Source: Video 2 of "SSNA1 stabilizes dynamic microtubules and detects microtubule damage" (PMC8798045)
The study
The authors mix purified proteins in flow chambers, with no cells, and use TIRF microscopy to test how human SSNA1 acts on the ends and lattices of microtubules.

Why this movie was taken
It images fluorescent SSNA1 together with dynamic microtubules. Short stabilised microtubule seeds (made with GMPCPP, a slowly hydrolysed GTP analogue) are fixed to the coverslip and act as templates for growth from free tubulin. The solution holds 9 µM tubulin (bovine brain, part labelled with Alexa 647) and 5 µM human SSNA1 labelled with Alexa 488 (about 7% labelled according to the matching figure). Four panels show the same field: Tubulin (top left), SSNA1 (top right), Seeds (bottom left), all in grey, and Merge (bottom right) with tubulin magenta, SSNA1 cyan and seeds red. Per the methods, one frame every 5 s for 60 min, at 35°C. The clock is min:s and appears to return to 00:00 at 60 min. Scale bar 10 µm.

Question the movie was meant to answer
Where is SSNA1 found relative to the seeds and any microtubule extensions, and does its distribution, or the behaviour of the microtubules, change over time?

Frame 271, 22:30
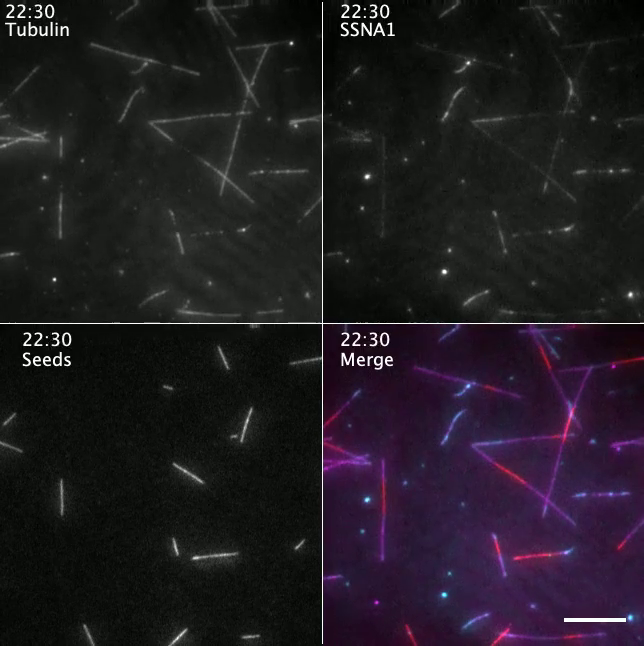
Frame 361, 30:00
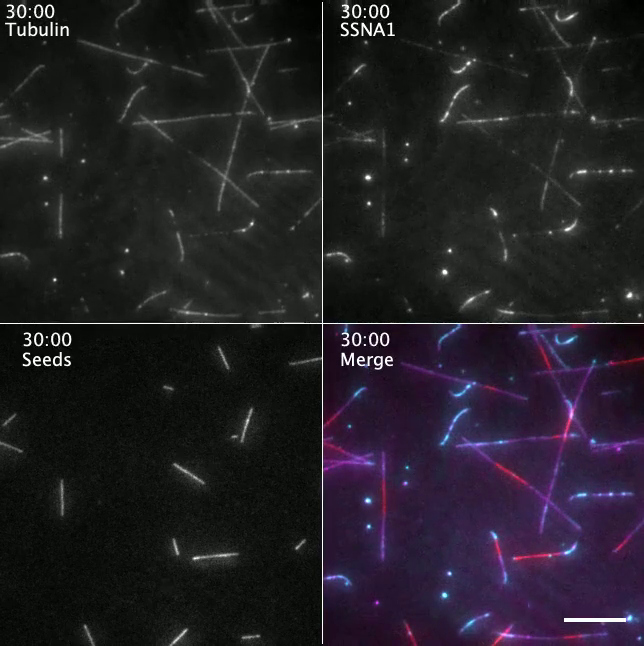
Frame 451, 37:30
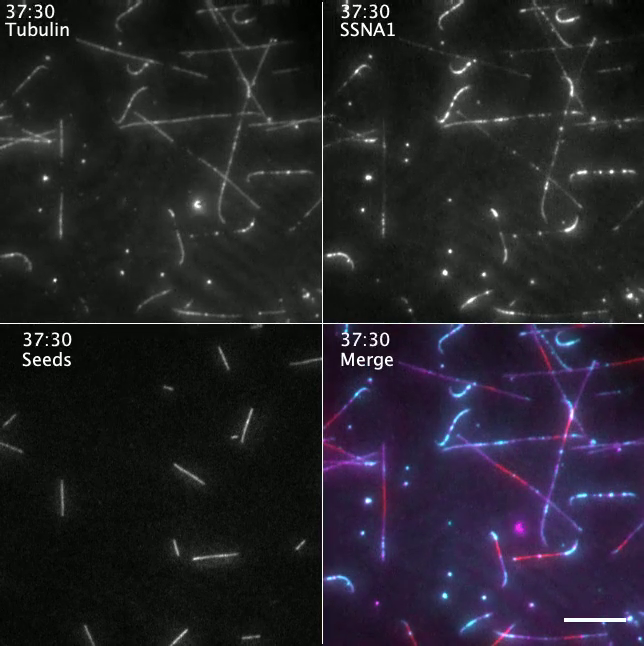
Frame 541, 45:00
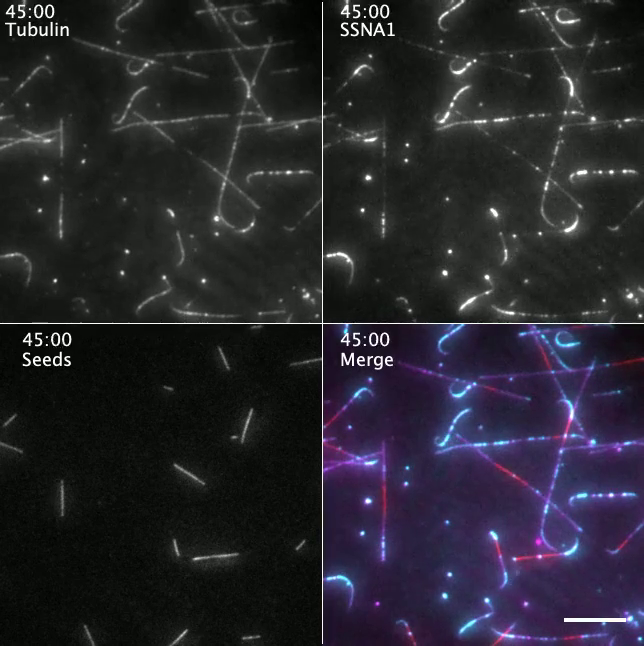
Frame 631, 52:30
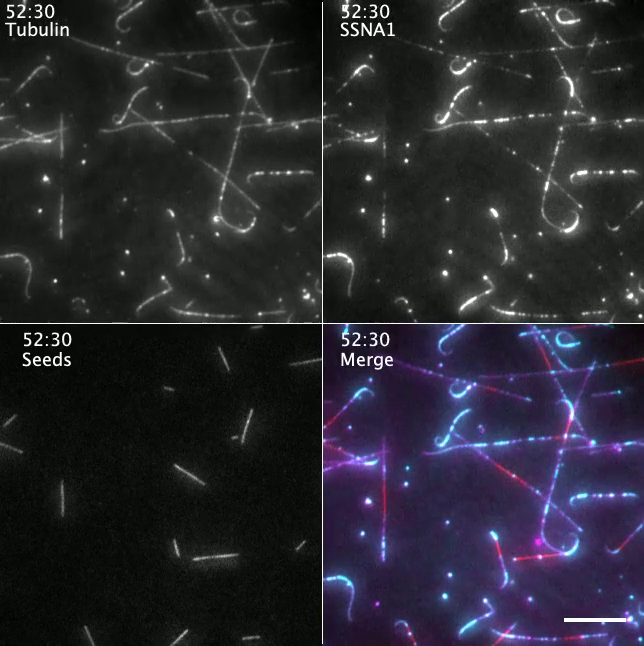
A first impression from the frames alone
Dense SSNA1 coating does not always curve the lattice, even when it is laid down near a growing tip. Seen: the short seed's long arm is among the best-coated lattices and stays almost straight along its coated length, although its coat advanced with tubulin addition. A short coated seedless microtubule also stays straight. Over the same period other coated ends form hooks and near-rings. Inference: SSNA1 amount is not enough to set curvature. Three readings can be separated. Curvature may need SSNA1 in the terminal structure before the tube closes, whereas the straight arm's coat trails slightly behind. It may depend on protofilament number or tube closure inherited from the seed or nucleus. Or attachment to glass and crossing filaments may hold some coated lattice straight.

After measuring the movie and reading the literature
Coated microtubules often stay straight
In one field, strong bends were found on 20 of 64 microtubule pieces that had the protein SSNA1 from about the time they were built and on 1 of 43 that were coated later, and one microtubule grew almost straight with SSNA1 near its tip, so having the coat is not enough to bend a microtubule.

First the limits. One field with 17 usable filaments was measured from compressed video. No test separated SSNA1 timing from clock time or growth speed, none released the filaments from the surface, and paired within filaments the effect of timing is not established (more curved in 5 of 8, p=0.20).

The reader saw that a dense SSNA1 coat does not always go with a bent microtubule, even near a growing tip. This holds for the best example and fails for the second. The long arm of the short seed shows SSNA1 within two minutes of tubulin on 12 segments, and 11 of these are straight; hooks and rings with similar SSNA1 per tubulin reach 0.4-1.0 per µm. The arm is not bright enough to be an obvious bundle, and its coat lags no more than that of curls. The short seedless microtubule has a clear hook at one end.

Across the field, strong curvature is found on 20 of 64 segments where SSNA1 arrived within two minutes of assembly, and on 1 of 43 where it arrived after more than five. The contrast survives two other thresholds. Lattice built nearly bare and coated later kept its shape: 20 of 21 segments showed no shift above 0.3 µm, and the exception lies at a crossing. So SSNA1 near assembly goes with curling but is not sufficient. But 11 of the 27 straight co-assembled segments come from the single arm, and late-coated lattice is nearly all early, fast-grown lattice.

Some measurements go against a simple rule. Within filaments, final SSNA1 follows curvature better than early SSNA1 (median rho 0.40 vs 0.10). A crescent segment is curved though SSNA1 came 7 min later. The latest lattice is mostly straight. Immobile lattice and methylcellulose leave adhesion as a rival.

Three other movies are compatible, but none tests the claim.

The source paper already says that SSNA1 intensity does not correlate with curvature and that SSNA1 induces curling at growing ends, and shows what looks like this field in Fig 3G. Its plot used 17 curled ends only. What is left is the straight co-assembled arm and the counts by arrival time. MAP6, reported in a review to coil microtubules when co-polymerised, is a related case. Timed SSNA1 wash-in on free extensions, with seeds of known protofilament number, would test cause.

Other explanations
Coat trails the tip on the straight arm: unlikely (0.1). Delay to S>20 is -1.8 to +1.7 min on lattice added after 8 min, as on the curls; shorter lags and true terminal incorporation cannot be resolved.
Bundle: unlikely (0.1). Arm tubulin 52 a.u., low within 43-96; protofilament number not measured.
Adhesion, 0.1% methylcellulose or crossings hold lattice straight: not excluded (0.35). Straight and curved lattice are equally immobile (lateral SD about 0.015-0.025 µm); no release test was possible.
Dose at assembly: partly true (0.35). Curved fraction is 3 of 58-like low (0.05) at early ratio <0.5, then 0.16, 0.40, 0.75, and 0.40 above 2 (n=5); it is not monotonic and the long arm (0.5-1.5 after 8 min) overlaps the curls.
Clock time or slow growth rather than SSNA1: not separable (0.35).
Seed-inherited protofilament number alone: filaments B, F, M and N change from straight to curved along their length, which argues against it as the only cause; not tested directly.

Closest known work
Nearest opened: PMC8798045, the source paper. Same: intensity does not set curvature; curling arises at growing ends. Left as new: counts by time of SSNA1 arrival, the nearly straight co-assembled arm, and late coating without bending, all in one field.
PMC12350680 (opened by search words): C. elegans SSNA-1 fibrils and microtubule branching; nothing on curvature in the passages returned.
PMC8131560 (opened by search words, review): reports that MAP6 co-polymerised within microtubules makes them coil (Cuveillier 2020). Same kind of effect; differs in being luminal and helical. The primary paper PMC7112752 was not available, so whether it tested preformed microtubules is unchecked.
PMC11722292 (not opened): preprint of PMC12350680.

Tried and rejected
My first count of late coating (35 segments) was chosen for being straight at the end, so it could not have shown bending; replaced by 21 segments chosen by SSNA1 only. The first statement that early SSNA1 beats final SSNA1 holds across filaments (partial rho 0.51 vs 0.19) but reverses within filaments (0.10 vs 0.40), so it is withdrawn as support. The centroid offset is biased toward zero; replaced by a peak offset. Dropped: upper diagonal trace (jumped filaments), G, the first two segments of Q, and the top-right ring, which landed at about 27 min and has no real assembly time. The U shape is two filaments meeting. Segments within a filament are not independent, so counts are not given p-values. Spline smoothing probably underestimates tight curls.

